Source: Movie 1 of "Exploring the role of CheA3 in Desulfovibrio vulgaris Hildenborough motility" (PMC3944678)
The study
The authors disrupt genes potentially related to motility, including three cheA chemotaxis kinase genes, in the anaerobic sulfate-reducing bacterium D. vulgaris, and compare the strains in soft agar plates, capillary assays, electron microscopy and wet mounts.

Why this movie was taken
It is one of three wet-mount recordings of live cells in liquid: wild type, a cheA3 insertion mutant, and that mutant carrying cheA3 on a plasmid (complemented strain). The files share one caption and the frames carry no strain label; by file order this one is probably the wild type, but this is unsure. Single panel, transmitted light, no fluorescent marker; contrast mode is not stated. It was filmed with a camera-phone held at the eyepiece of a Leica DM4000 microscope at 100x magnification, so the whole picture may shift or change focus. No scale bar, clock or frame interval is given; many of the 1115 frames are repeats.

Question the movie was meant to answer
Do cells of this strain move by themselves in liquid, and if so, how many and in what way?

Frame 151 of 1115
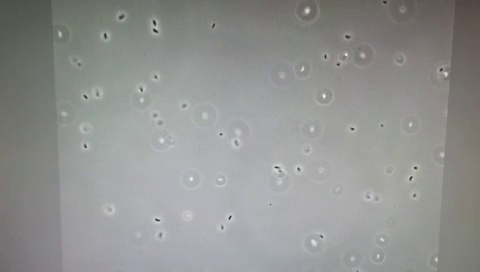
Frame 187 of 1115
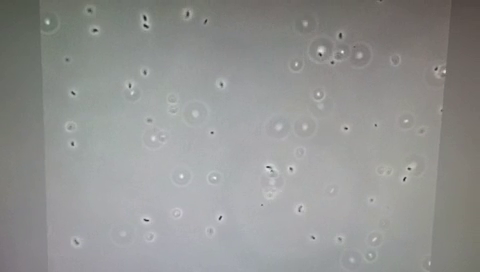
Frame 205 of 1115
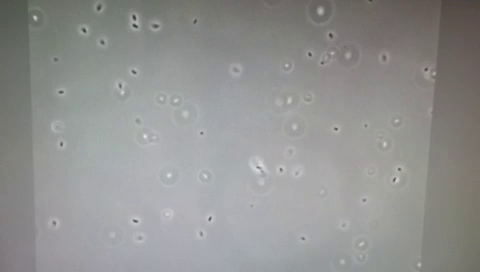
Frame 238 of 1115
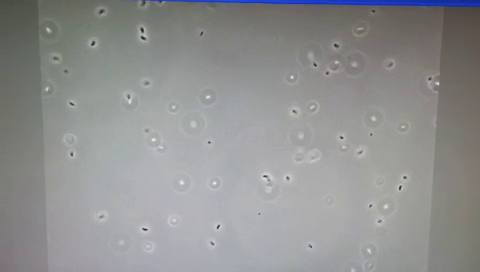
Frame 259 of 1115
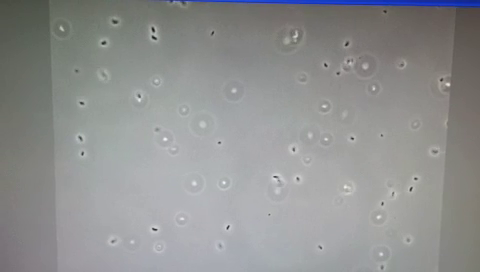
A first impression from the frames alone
No confirmed reversals in long runs of a bacterium expected to carry one polar flagellum. The three apparent back-ups in about 7,600 cell-frames were crossings of two cells. Many other polar-flagellate bacteria switch between forward and backward swimming often. If this is wild type, D. vulgaris may suppress switching in this wet mount, perhaps through its chemotaxis kinases, oxygen exposure or lack of stimulus. If it is the cheA3 mutant, loss of switching would be a direct phenotype. The file identity therefore changes the meaning.

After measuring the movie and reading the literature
Swimmers back up in two films, not one
In one film of a bacterium with a single tail no swimmer clearly backs up in 127 tracks, while in two sister films of related, unlabelled strains at least five lone cells plainly do, so this species can reverse.

Not testable first: the files carry no strain labels, there is one film per strain, and oxygen and growth phase are unrecorded. Cause therefore stays open.

D. vulgaris cells in Figure 2 show one flagellum. A cell of that kind normally backs up when its motor switches direction. The first reader saw no true reversals in Movie1. I agree, but the sister films show that it is not general.

I registered the hand-held films on stuck cells, removed the background and tracked swimmers with linkers that do not punish back-ups. Paths in Movie1 are smooth arcs and loops. In 4,526 swimming cell-frames, all 57 candidate turns were viewed and none is a clear reversal; one, at frame 95, is ambiguous.

When I made real cells retrace their path in the pixels, the pipeline recovered 40-44 of 50 back-ups lasting three kept frames or more, against 1-2 of 50 with nothing injected. Back-ups of two kept frames were mostly missed, 8 of 50. Very brief reversals, the first reader's own refutation, remain possible.

The sister films give natural positives: three cells in 1,613 cell-frames of Movie2 and six cells in 1,253 of Movie3. Five of the nine retrace cleanly in free view; four are weaker. With recall-corrected exposure, 0 of 9 in Movie1 gives p = 0.00016, 0 of 5 clean gives 0.008, and 1 of 6, counting frame 95 as a reversal, gives 0.03. Movie2 alone with clean cells is only 0.051. These tests are post hoc and unblinded.

So the observation stands for Movie1, but 'D. vulgaris suppresses switching in wet mounts' is too wide. If each file is one strain, either Movie1 is the cheA3 mutant and may be a smooth swimmer, or the mutant is in a film where some cells reverse and CheA3 is not essential for that. Caption order favours the second. The mutant's small halo, missing attraction to sulfate and low capillary entry fit the first. Movie1's stuck cells also look shorter (4.3 px against 6.4 and 5.3), so culture condition may explain it without genetics.

The paper says only that all three strains are motile. Loss of reversals without chemotaxis signalling is known elsewhere, for instance H. pylori without CheY. I found no reversal rate for D. vulgaris, though older aerotaxis papers were not accessible. Labelled, anaerobic, timed films would decide.

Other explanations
1) Tracking blindness in the crowded film: unlikely for back-ups of 3 or more kept frames (40-44 of 50 recovered). Open for 2 kept frames or less (8 of 50). About 10-15% that this explains the contrast.
2) Movie1 is the cheA3 mutant and lacks the kinase that drives switching. For: the usual phenotype, halo and capillary defects. Against: caption order. About 30%. Untested.
3) Growth phase, oxygen or medium at filming. For: different apparent cell length and mover density. Against: nothing recorded. About 60%, together with ordinary sample variation. Untested.
4) Events in Movies 2 and 3 are collisions or surface bounces. Against: 5 of 9 cells retrace in free view with no contact before the turn. Possible for the cell at 981. A bounce off the glass cannot be ruled out for any cell because depth is not measured. About 10-15% for the set.
5) Camera drift: unlikely. Stuck cells were the reference; residual about 0.5 px in Movies 2 and 3. The residual for main printed as undefined, so for main I rely on its sharp median image.

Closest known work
PMC3944678 (opened): same films; motile or not, no reversals.
PMC7834020 (opened, passages): Helicobacter pylori run-reverse cells tracked at low magnification; cells retrace on reversal, and without CheY the clockwise bias is zero. Nearest opened paper for method and logic; it has labelled strains and proper statistics.
PMC7666153 (opened, abstract passage only): Shewanella CheA3 phosphorylates CheY3, which changes swimming direction; the shared name is not evidence of orthology.
PMC11784015 (opened, passages): D. vulgaris attachment; no reversal rates in those passages.
PMC4640873, PMC8478464 (not opened, search abstracts): forward/backward swimming in single-flagellum Vibrio.
LEFT AS NEW: visible reversals in two of three D. vulgaris films and none clear in the third. No reversal rate for D. vulgaris turned up in the searches. Eschemann 1999 and Fischer and Cypionka 2006, cited by the source, could not be opened and may describe reversals in other Desulfovibrio.

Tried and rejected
AGAINST MY READING: back-ups of 2 kept frames are mostly missed in main (8/50); 4 of 9 natural reversals are weak; frame 95 in main is ambiguous; Movie2 alone with clean cells gives p = 0.051; injection recall in Movie2 was only 17-18 of 25; nothing-injected calls were 1-2 of 50 in main and 1 of 25 in Movie2.
REJECTED: period-3 repeats in the kept frames. The first injection run gave no output and was replaced. A tight-circling cell in Movie3 gave about 20 false reversals and was excluded. Automatic isolation counts of 6, 8 and 11 still contain crossings, edge cases and circling, and were not used as they stand. Turning handedness was mixed in every film (main 32% one way, 56% the other) and could not tell forward from backward swimming. No micrometres or seconds: no scale or clock. Body tilt at reversal was judged by eye only.

